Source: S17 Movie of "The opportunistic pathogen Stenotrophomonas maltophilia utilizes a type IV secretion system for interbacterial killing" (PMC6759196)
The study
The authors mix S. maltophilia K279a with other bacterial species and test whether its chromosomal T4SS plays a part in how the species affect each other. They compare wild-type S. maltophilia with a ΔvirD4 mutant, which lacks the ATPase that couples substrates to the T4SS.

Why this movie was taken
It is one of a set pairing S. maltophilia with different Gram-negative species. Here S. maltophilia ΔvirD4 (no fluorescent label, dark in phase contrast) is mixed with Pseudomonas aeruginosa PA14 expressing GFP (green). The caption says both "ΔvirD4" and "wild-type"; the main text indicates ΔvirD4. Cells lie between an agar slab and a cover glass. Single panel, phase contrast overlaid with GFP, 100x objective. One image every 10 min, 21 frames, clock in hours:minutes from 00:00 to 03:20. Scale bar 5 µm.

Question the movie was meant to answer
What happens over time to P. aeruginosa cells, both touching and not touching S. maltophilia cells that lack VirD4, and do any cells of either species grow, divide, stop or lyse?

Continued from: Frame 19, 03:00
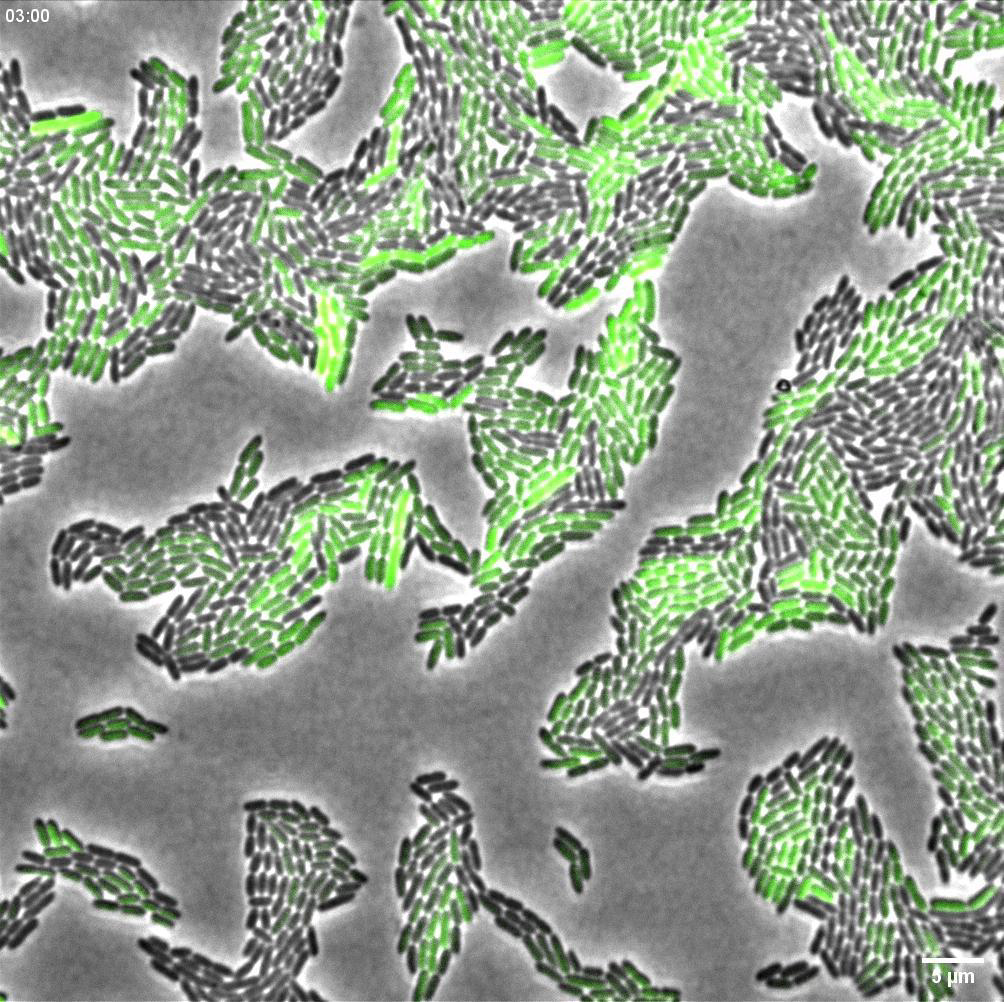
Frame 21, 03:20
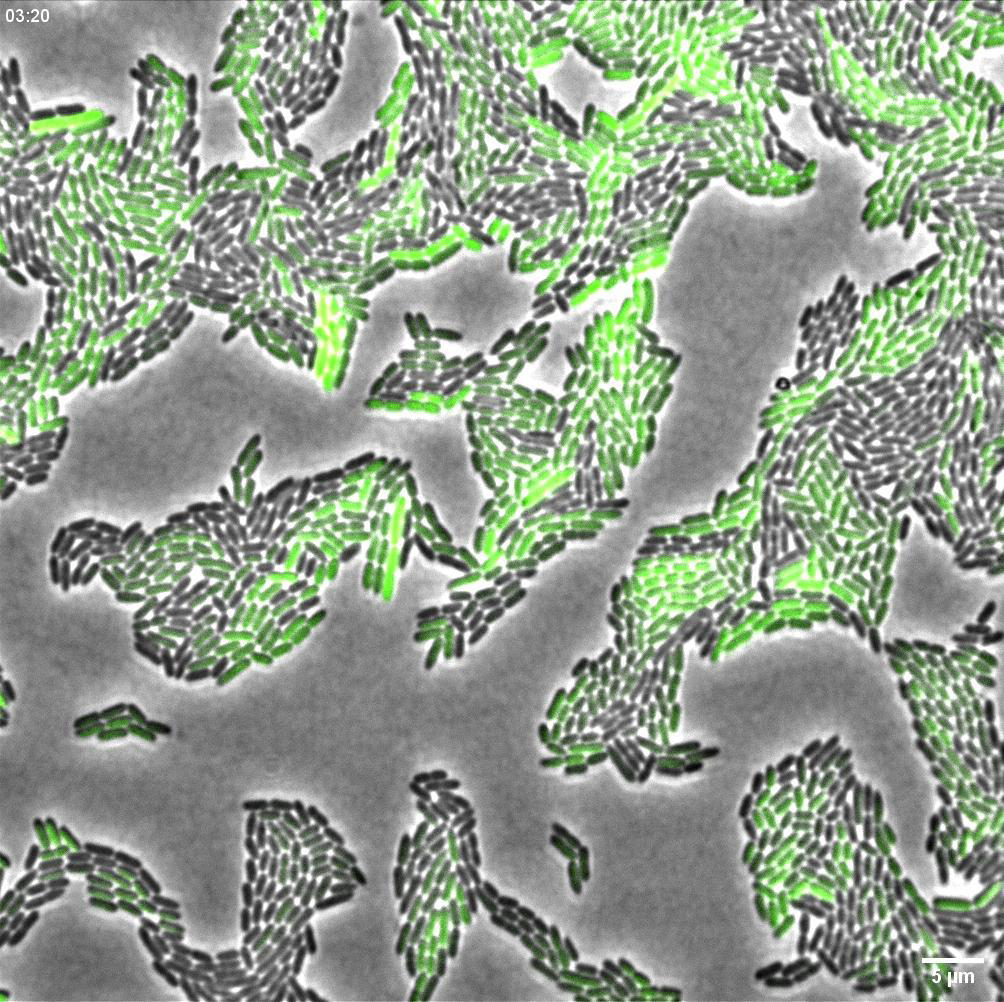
Growth in both species keeps fusing communities, and contact still brings no visible killing. P. aeruginosa and S. maltophilia ΔvirD4 groups along the lower left edge, separate for the first ten minutes, then join into one continuous arch, a late, quick step that suggests accumulated growth pressure shifting whole rows of cells. In the central-left community, S. maltophilia reorient and fan out inside the lower lobe within ten minutes, closing its notch with the P. aeruginosa-rich lobe above. A bright P. aeruginosa strand kinks and breaks up at its tip as it reaches a mixed neighbour, yet its cells keep GFP. An isolated P. aeruginosa four-cell group adds about 8% to its area in these twenty minutes, so growth without contact continues, only a little slower than at the start.

The bright spot noted at 03:00 has closed among intact rods, so it was more likely a packing gap than a damaged cell.

Over 200 minutes, both species have grown and divided with no convincing lysis. This fits T4SS-dependent harm needing VirD4, and gives no sign of P. aeruginosa killing S. maltophilia, but showing VirD4's role requires the wild-type pairing.

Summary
S. maltophilia uses its chromosomal T4SS to pass effectors into touching bacteria. VirD4 recruits those substrates, so ΔvirD4 cells should deliver almost nothing. P. aeruginosa PA14 carries contact-dependent weapons of its own, although the movie images no secretion.

At 00:00 intact cells of both species already lay in mixed clusters, while some sat apart. Both grew from the first frames: over the first 90 minutes isolated groups of either species doubled in area in about two hours. P. aeruginosa constricted, split and slid its daughters alongside each other, with or without S. maltophilia contact. S. maltophilia did the same: three long rods became six cells by 00:40, and an isolated pair became a two-by-two block by 01:30. From 01:30 to 02:30 elongation extended flanks, filled notches and joined neighbouring groups, probably by growth pressure. By 03:20 most cells lay in merged mixed communities, and separate groups along the lower left formed one arch. Cells stayed rod-shaped and sealed, P. aeruginosa GFP faded gradually rather than vanishing from single cells, and a suspicious bright spot at 03:00 closed among intact rods.

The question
P. aeruginosa cells grow and divide both when touching ΔvirD4 S. maltophilia (the isolated mixed pair, 00:30–01:00; the wedged group, 01:30–02:30) and when apart (the folded pair and the four-cell block, 01:30–02:30). S. maltophilia also divides, alone and beside P. aeruginosa, from the first half hour. I saw no convincing lysis or contact-dependent arrest in either species.

The movie answers clearly that obvious killing is absent over 200 minutes. Early on, contact does not visibly slow growth: the isolated mixed pair as a whole expands at least as fast as single-species groups. Later, crowding prevents reliable counting, and rare lysis hidden in packed areas could be missed. In the companion movie with wild-type S. maltophilia, by contrast, at least six P. aeruginosa cells touching S. maltophilia disappear within single ten-minute intervals, some leaving a faint grey remnant. That makes VirD4 the likely difference, but these are two separate fields, and a complemented mutant and replicates would be needed to establish it.

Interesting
1. P. aeruginosa GFP holds steady for about 50 minutes, then dims. Two isolated groups fall to about half to 60% of their starting level while more than doubling in area, and the lower triangular group dims further. Very bright patches seem to stay bright, but the overlay clips their signal, so their fading is underestimated. Dilution, as growth outpaces GFP synthesis, could explain much of this; bleaching could add to it. The dimming is certain, the cause is not. Lineage tracking with a chromosomal reporter and a second constitutive label would test it, and would prevent dim P. aeruginosa being mistaken for S. maltophilia.

2. An isolated P. aeruginosa group still grows by about a quarter between 02:30 and 03:20, but its doubling time lengthens from about 120 to about 150 minutes. Nutrient or oxygen limitation, or light stress, could cause this mild slowing. My confidence is moderate because few groups remain isolated to the end. Fresh or perfused medium and reduced illumination would distinguish these.

3. Both species remain in same-species patches and strands, with no clear sign of P. aeruginosa twitching away. Growth may therefore limit contact to patch borders. The patches are clear, but ten-minute intervals could hide brief motility. Faster imaging and a pilA mutant would test this.

